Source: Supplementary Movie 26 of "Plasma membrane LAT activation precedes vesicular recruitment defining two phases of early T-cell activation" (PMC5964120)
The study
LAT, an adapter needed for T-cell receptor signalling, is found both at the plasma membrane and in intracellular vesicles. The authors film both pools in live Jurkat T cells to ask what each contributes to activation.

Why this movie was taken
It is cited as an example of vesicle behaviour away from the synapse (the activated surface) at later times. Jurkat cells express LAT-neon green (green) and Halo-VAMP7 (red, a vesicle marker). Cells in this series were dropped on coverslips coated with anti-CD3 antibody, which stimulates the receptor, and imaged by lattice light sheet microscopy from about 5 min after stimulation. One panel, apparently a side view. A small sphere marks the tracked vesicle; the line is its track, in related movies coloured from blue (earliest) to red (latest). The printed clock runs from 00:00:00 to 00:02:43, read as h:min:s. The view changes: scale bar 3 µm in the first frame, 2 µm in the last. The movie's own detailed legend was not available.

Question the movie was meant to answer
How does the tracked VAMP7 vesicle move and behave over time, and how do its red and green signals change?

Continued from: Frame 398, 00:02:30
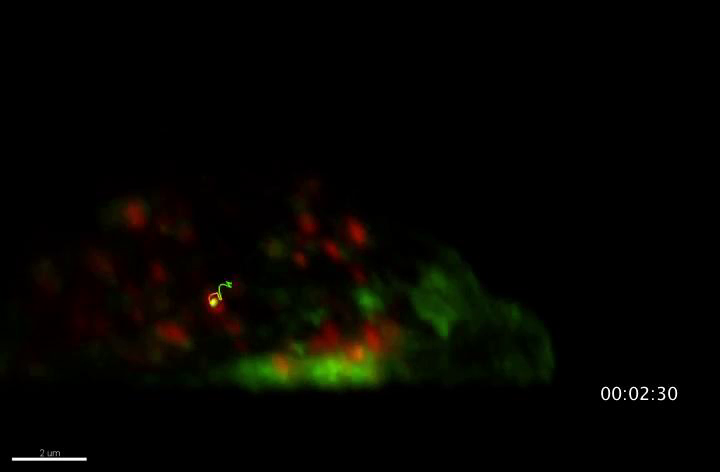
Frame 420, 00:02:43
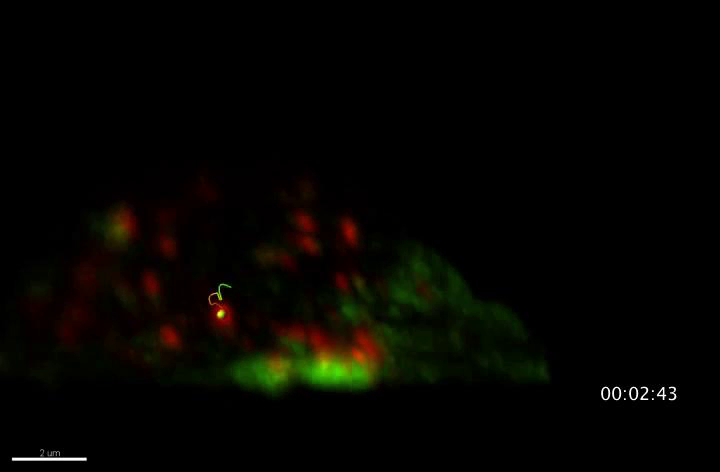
The tracked vesicle makes one more slow move toward the synapse, but the movie ends without delivery. It sinks about 0.3 µm with small sideways reversals, reaching roughly 1.9 µm above the coverslip. At 153 s VAMP7 trails from it toward its dim neighbour. By 156 to 160 s that neighbour is no longer distinct, and the tracked vesicle's VAMP7 rim is rounder and brighter. Merger between two VAMP7 compartments could explain this, but so could overlap or rotation. Its net movement follows the line to the neighbour, which modestly favours a shared microtubule. No lasting LAT gain is clear outside the sphere.

Just above the contact, VAMP7 structures spread into a slanting row while LAT concentrates in one part of the contact. Delivery could contribute, but so could LAT redistributing within the membrane; no fusion is resolved. The far-margin LAT patch breaks into streaks, broadens again by 156 s, then thins, supporting a moving surface fold.

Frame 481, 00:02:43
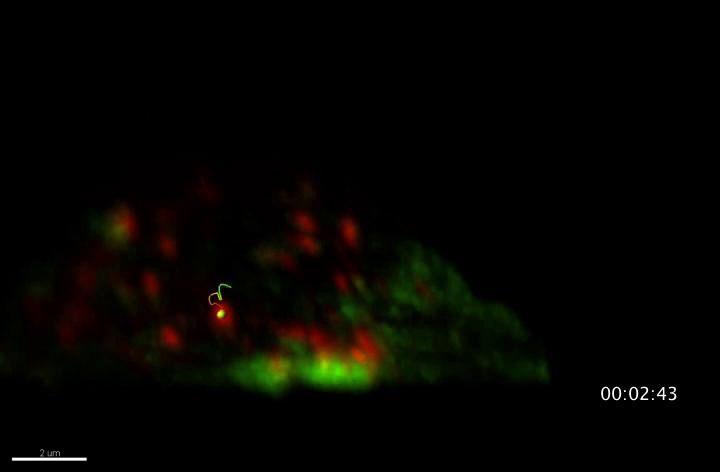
The cell is held at its last time point, 2 min 43 s: no vesicle moves and neither VAMP7 nor LAT changes, so the movie ends with the tracked vesicle still undelivered, about 1.9 µm above the coverslip.

The held view adds a little to the possible merger. A faint VAMP7 spot remains roughly 1 µm from the vesicle, toward the LAT-rich contact, about where the farther of its two dim neighbours lay. Only the nearer neighbour is then unaccounted for, which fits the vesicle having reached or joined it, though overlap or movement out of view would look the same.

Over the whole movie, the vesicle makes one long excursion and then mostly short reversing steps with a slow descent. It stays VAMP7-rich, while LAT beside or over it comes and goes, the longest spell lasting about 20 s around the first minute. In this cell, therefore, VAMP7 on a vesicle does not by itself mark lasting LAT cargo or imminent fusion at the synapse.

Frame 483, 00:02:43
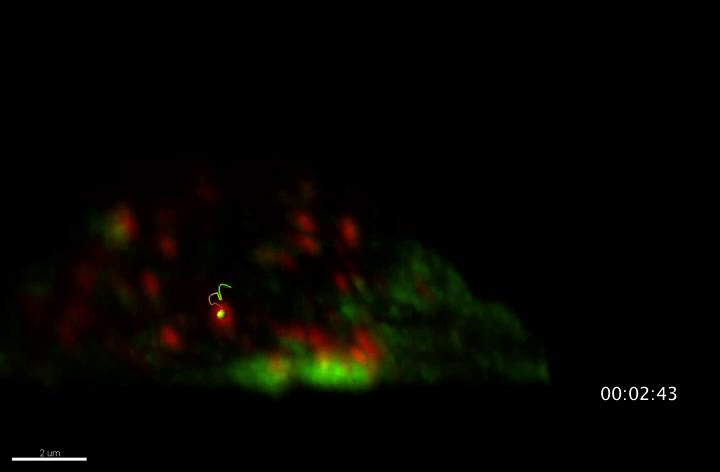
The cell is still held at its last time point: no vesicle moves and neither VAMP7 nor LAT changes, so this interval adds nothing about transport, fusion or cargo. The tracked vesicle stays about 1.9 µm above the coverslip, with VAMP7 around it and no clear LAT outside the sphere.

The held view shows LAT at the contact as two unequal lobes, with a VAMP7-containing spot near the dip between them and the slanting VAMP7 row above the brighter lobe. Vesicles gathering close to separate LAT-rich membrane domains could look like this, but so could a folded contact seen from the side, and no fusion is resolved.

My closing statement needs a limit: it rests on one vesicle followed for under three minutes, so LAT too faint to see or hidden by the sphere, or delivery after the movie ends, remains possible.

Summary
This Jurkat cell is activated from below by anti-CD3. LAT is concentrated at the contact, where its phosphorylation normally recruits signalling partners, and is also present in internal structures. VAMP7, a vesicular SNARE, marks compartments crowded above the contact, probably around an unlabelled centrosome, and others scattered higher up.

The tracked vesicle starts about 4.3 µm above the coverslip and barely moves for 9 s. It then runs down to about 2.3 µm by 16 s and is climbing again by 19 s, recovering about 1.2 µm by 25 s. This fits opposing microtubule motors, although the cell body dips too. From about 28 s it makes short reversing steps, including a dip at 57 s, while drifting sideways and sinking. It ends at 2 min 43 s, about 1.9 µm above the coverslip, with no delivery seen. Meanwhile some VAMP7 neighbours move independently, upper vesicles shift over an anchored contact, and contact LAT changes from one peak to two unequal lobes.

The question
The movie answers this partly. Movement is clear: one long down-and-back excursion (9 to 25 s), then mostly short reversals with slow net descent. The vesicle never reaches the synapse.

It remains VAMP7-positive. Its rim dims during and after the long run by more than whole-cell VAMP7 does, so membrane loss, rotation or movement out of view is likelier than bleaching alone. It is rounder from 76 s, without lasting brightening, and brighter from about 153 s, after a VAMP7 neighbour comes close at 144 s and later ceases to be distinct; merger or overlap could explain this.

LAT beside it comes and goes: at its lower end up to 9 s and at 16 s, around it at 22 s, and more persistently from about 48 to 70 s. It is gone by 76 s, with no lasting gain. The sphere hides its centre, and LAT signal in the cell body falls by more than half over the movie, against about a quarter at the contact, so weak late LAT cargo cannot be excluded. Motors and fusion are not shown directly.

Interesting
1. A mixed LAT and VAMP7 structure seems to separate: VAMP7 moves away by 137 s, a thin process reaches back to LAT at 140 s, and two VAMP7 bodies follow by 144 s. This could be tubule-based sorting (low to moderate confidence; aligned vesicles are possible). Faster three-dimensional imaging with labelled microtubules and a retromer or sorting-nexin marker would test it.

2. A VAMP7 bridge with some LAT joins the tracked vesicle to a lower one twice, at 48 s and 57 s, with a gap between, and LAT then accompanies the tracked vesicle until about 70 s. It could be a brief exchange of membrane (low to moderate confidence; a passing LAT vesicle would look similar). Photoconverting VAMP7 or LAT on one vesicle would show whether protein crosses.

3. LAT at the contact flattens, then forms two lobes beneath a VAMP7 row. The change itself is fairly secure; whether it reflects delivery, membrane redistribution or folding is not. TIRF with a pH-sensitive VAMP7 reporter, LAT photobleaching and VAMP7 depletion could separate these.

